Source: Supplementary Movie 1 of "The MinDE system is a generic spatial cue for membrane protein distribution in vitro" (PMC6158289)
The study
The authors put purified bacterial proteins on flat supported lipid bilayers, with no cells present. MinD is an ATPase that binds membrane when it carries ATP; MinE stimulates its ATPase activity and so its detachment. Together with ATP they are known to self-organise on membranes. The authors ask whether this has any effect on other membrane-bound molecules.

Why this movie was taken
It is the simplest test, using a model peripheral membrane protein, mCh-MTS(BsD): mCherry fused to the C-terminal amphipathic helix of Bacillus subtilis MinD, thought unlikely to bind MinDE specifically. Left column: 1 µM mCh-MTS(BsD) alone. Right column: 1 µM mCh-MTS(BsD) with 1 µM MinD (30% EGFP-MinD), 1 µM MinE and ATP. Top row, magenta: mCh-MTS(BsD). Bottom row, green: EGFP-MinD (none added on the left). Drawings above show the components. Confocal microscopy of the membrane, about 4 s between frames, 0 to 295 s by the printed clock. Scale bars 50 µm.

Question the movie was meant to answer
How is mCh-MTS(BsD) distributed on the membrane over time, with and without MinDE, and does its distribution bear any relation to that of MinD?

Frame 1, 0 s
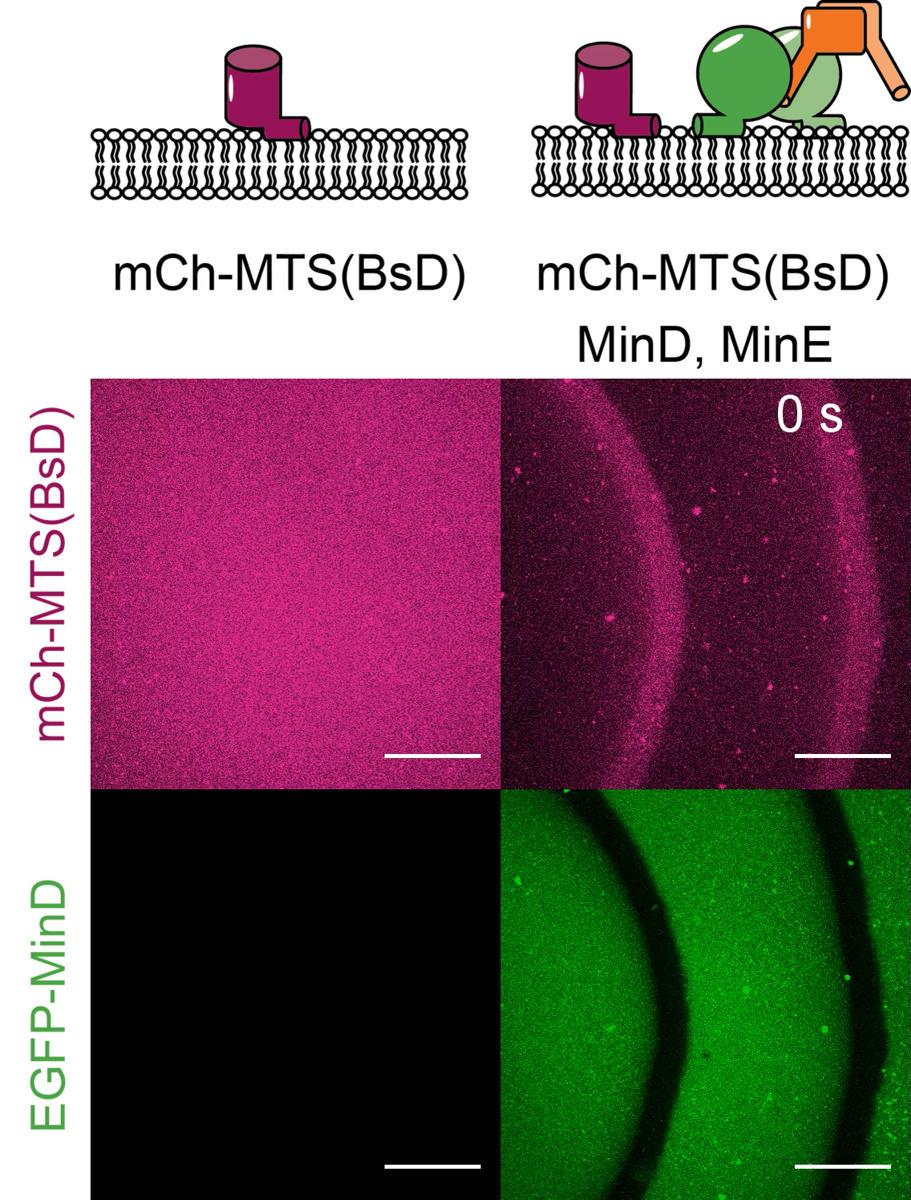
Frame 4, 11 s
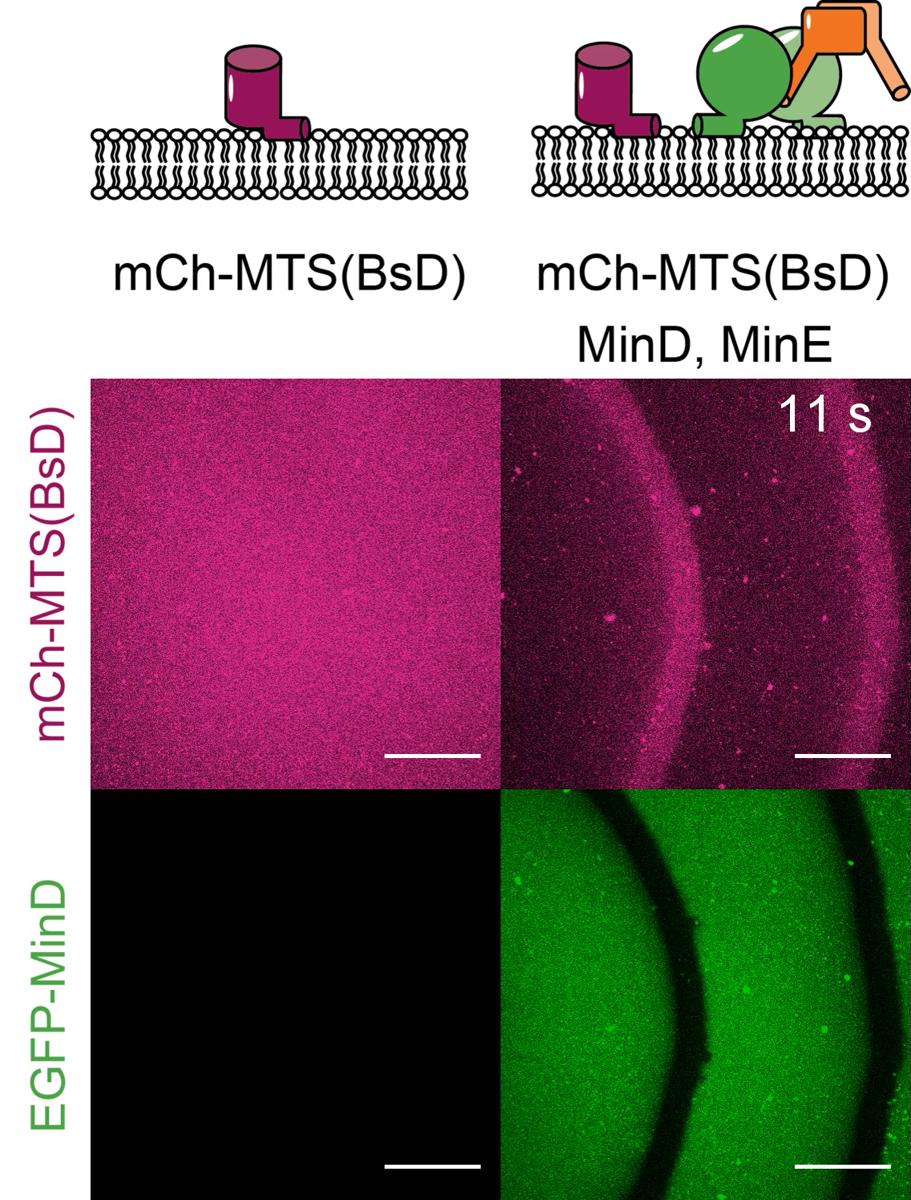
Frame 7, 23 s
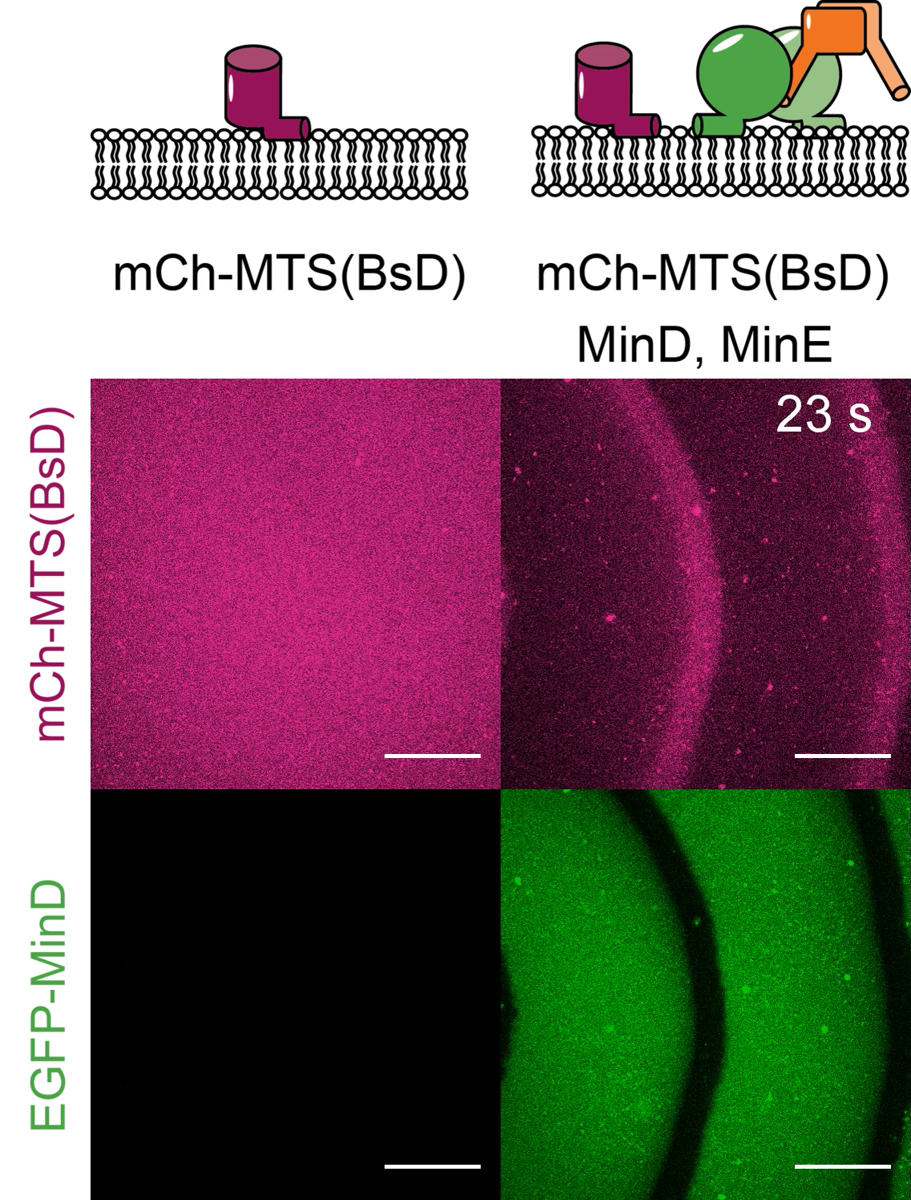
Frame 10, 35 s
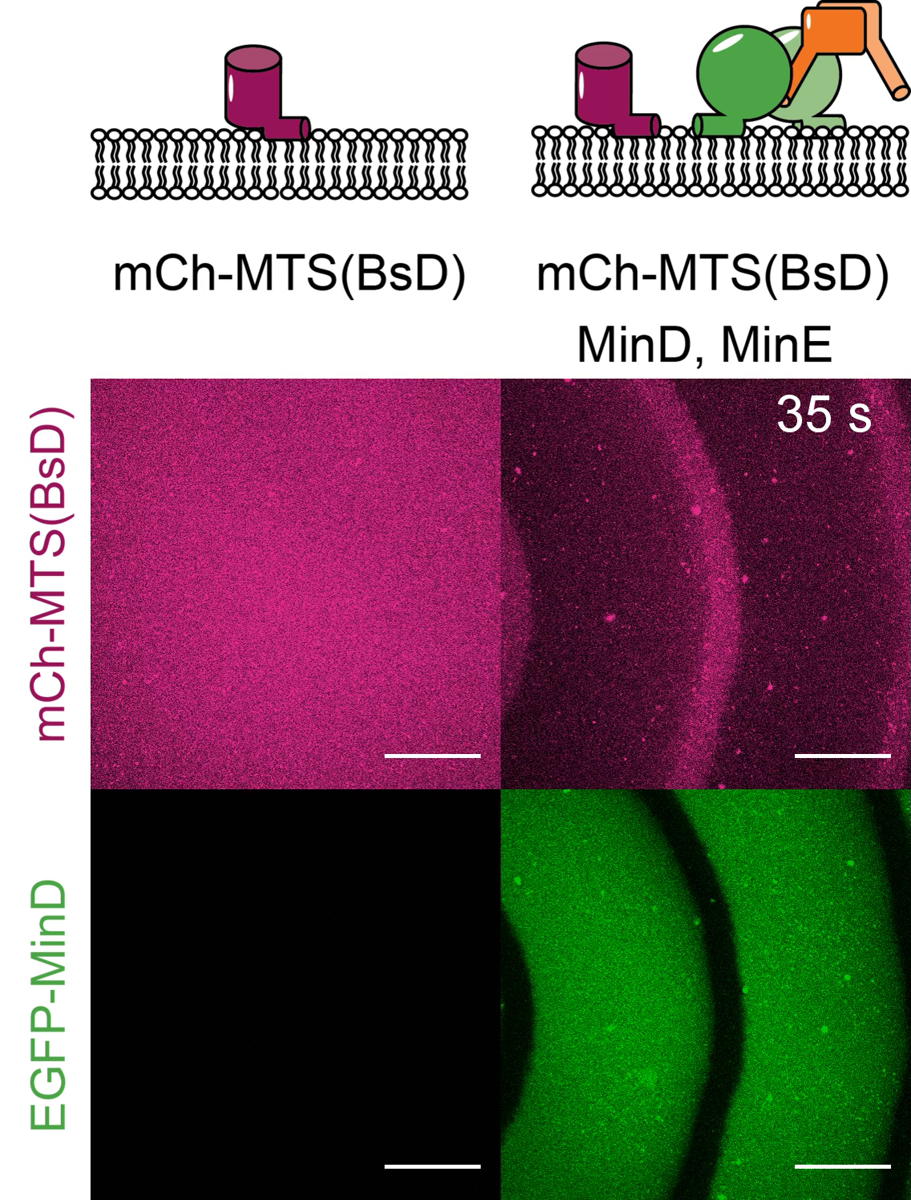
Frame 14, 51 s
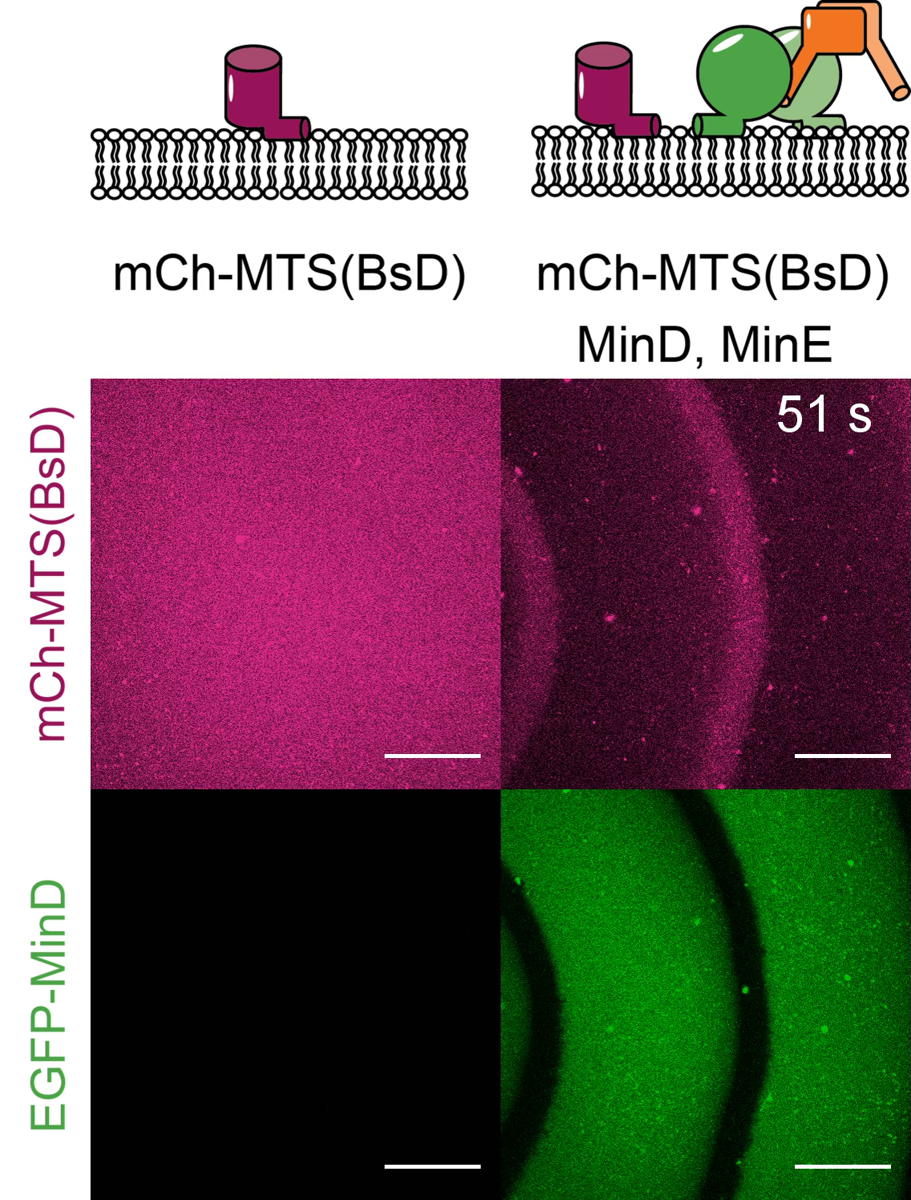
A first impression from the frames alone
A helix-anchored protein with no known MinDE partner is redistributed into the inverse of every MinD wave. In the frames, mCh-MTS(BsD) is nearly even and static alone. With MinDE it is sparse under dense MinD and fills each MinD-poor gap as the gap moves at about 0.8-1 µm/s, through three successive release zones on the same membrane. The pattern moves over membrane that holds fixed spots, so fixed lipid patches cannot explain it. Inference: occupation of the membrane by MinDE excludes or displaces an unrelated protein, so MinDE could position molecules without specific binding. Crowding, competition for anionic lipid and solution exchange are not separated.

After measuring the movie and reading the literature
MinDE waves push an unrelated membrane protein aside
Travelling waves of the bacterial proteins MinD and MinE leave an unrelated membrane-bound test protein mainly in the gaps between waves; this is real, and it is the headline result of the paper the movie comes from.

What was not tested comes first. These movies contain no static MinD layer without MinE, no change of anionic lipid, no labelled MinE, and no unlabelled-MinD control for this exact anchor. The redistribution is seen; its physical cause is inferred.

The first reader saw that mCherry carrying only a membrane-binding helix lies nearly evenly on a bare bilayer but, with MinDE and ATP, collects in the moving gaps between MinD waves. That is correct. The two channels are anticorrelated in 75 of 75 frames (median r = -0.78), and the protein-alone panel shows no such pattern. The gaps travel at about 0.89 µm/s over bright spots that stay still, which excludes fixed patches. A brightness step at frame 13 does not affect this.

The effect repeats in five of five other movies opened. In Movie 2 all five helix anchors are depleted under MinD, the weakest being 1xMreB, while mCherry without a helix is not (gap-to-dense ratio 0.999). That control argues against cross-talk and solution exclusion. The same protein counter-oscillates in one microcompartment (r = -0.99). Streptavidin is anticorrelated only locally; whole-image correlation in Movie 4 is mostly near zero. The loss after vanadate in Movie 5 is weak evidence, because MinD then has little pattern to correlate with.

The best explanation is non-specific competition for membrane by dense MinDE. The overall loss of membrane mCherry fits displacement into solution. Footprint, anionic lipid and altered membrane properties are not separated, and the authors leave this open. The claim covers five helices and, with a different pattern, streptavidin; the paper itself reports a non-binding anchor and static FtsZ networks as limits.

None of this is new. It is the title, abstract and Figure 1 of the source paper; other anchors are in Figure 2, unlabelled and swapped-dye controls for related probes in Supplementary Figure 2, and the competition model in Figure 7. A 2019 review repeats it. Some other panels showing this protein (Supplementary Figures 9a, 10a, Figure 4e-g) were read only as legends.

What remains is a kinetic detail. The paper says 'perfectly anticorrelated', yet mCherry lags by 2.6 s in Movie 1 and 3.6-4.5 s for five of five anchors in Movie 2. This is about one frame or less; left and right sides disagree in Movie 14 (4.7 and 2.8 s), alternating acquisition may contribute, and Figure 7b already draws an asymmetric curve.

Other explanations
1. Optical artefact (bleed-through, quenching, FRET). Against: GFP leaking into red would give positive correlation (inference); alternating illumination; His-mCh flat in the same channels; authors' unlabelled-MinD/MinE control works for MTS(2xMreB) and streptavidin, and dye swap for streptavidin. Limit: neither control was shown for mCh-MTS(BsD) itself. About 2%.
2. Solution exclusion or focus effect. Against: His-mCh ratio 0.999. About 3%.
3. Specific binding to MinDE. Against: five different helices respond alike in sign. About 5%.
4. Fixed lipid patches. Against: bands move at 0.89 µm/s over stationary spots. Under 1%.
5. Competition for or remodelling of anionic lipid, within the broad explanation. Untested here; authors leave viscosity and lipid content open. Perhaps 30% as an important contributor.

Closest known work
PMC6158289 (opened): the source paper, same experiment, same conclusion, more controls. Nothing is left as new except the unquantified lag.
PMC6803595 (opened in passages): the group's 2019 review restating non-specific transport by MinDE as a steric propagating barrier; notes weak shifting of labelled lipids.
PMC4858940 (opened in passages): proteomics showing Min deletion changes abundance of mainly peripheral inner-membrane proteins; same theme in cells, but bulk abundance, no waves, and 6 of 10 tested targets bind Min proteins.
PMC4215534 (seen in search only, not opened): MinCDE gradients directing division machinery in compartments.

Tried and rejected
Rejected as the cause: bleed-through, quenching, solution exclusion, stage drift, fixed patches and shared illumination. The frame 13 brightness step does not produce the result. One of four front tracks was discarded as a tracking failure. His-mCh and mCh-alone give no usable lag (minimum correlation about 0), as nulls should. Withdrawn from my first draft: the claim that mCh drains for over 60 s after MinD recovers; that streptavidin and DNA behave 'alike' to mCh (DNA was not measured); and that left-right agreement excludes a channel shift, since Movie 14 disagrees. Searches for later MinDE cargo-transport work found nothing closer.

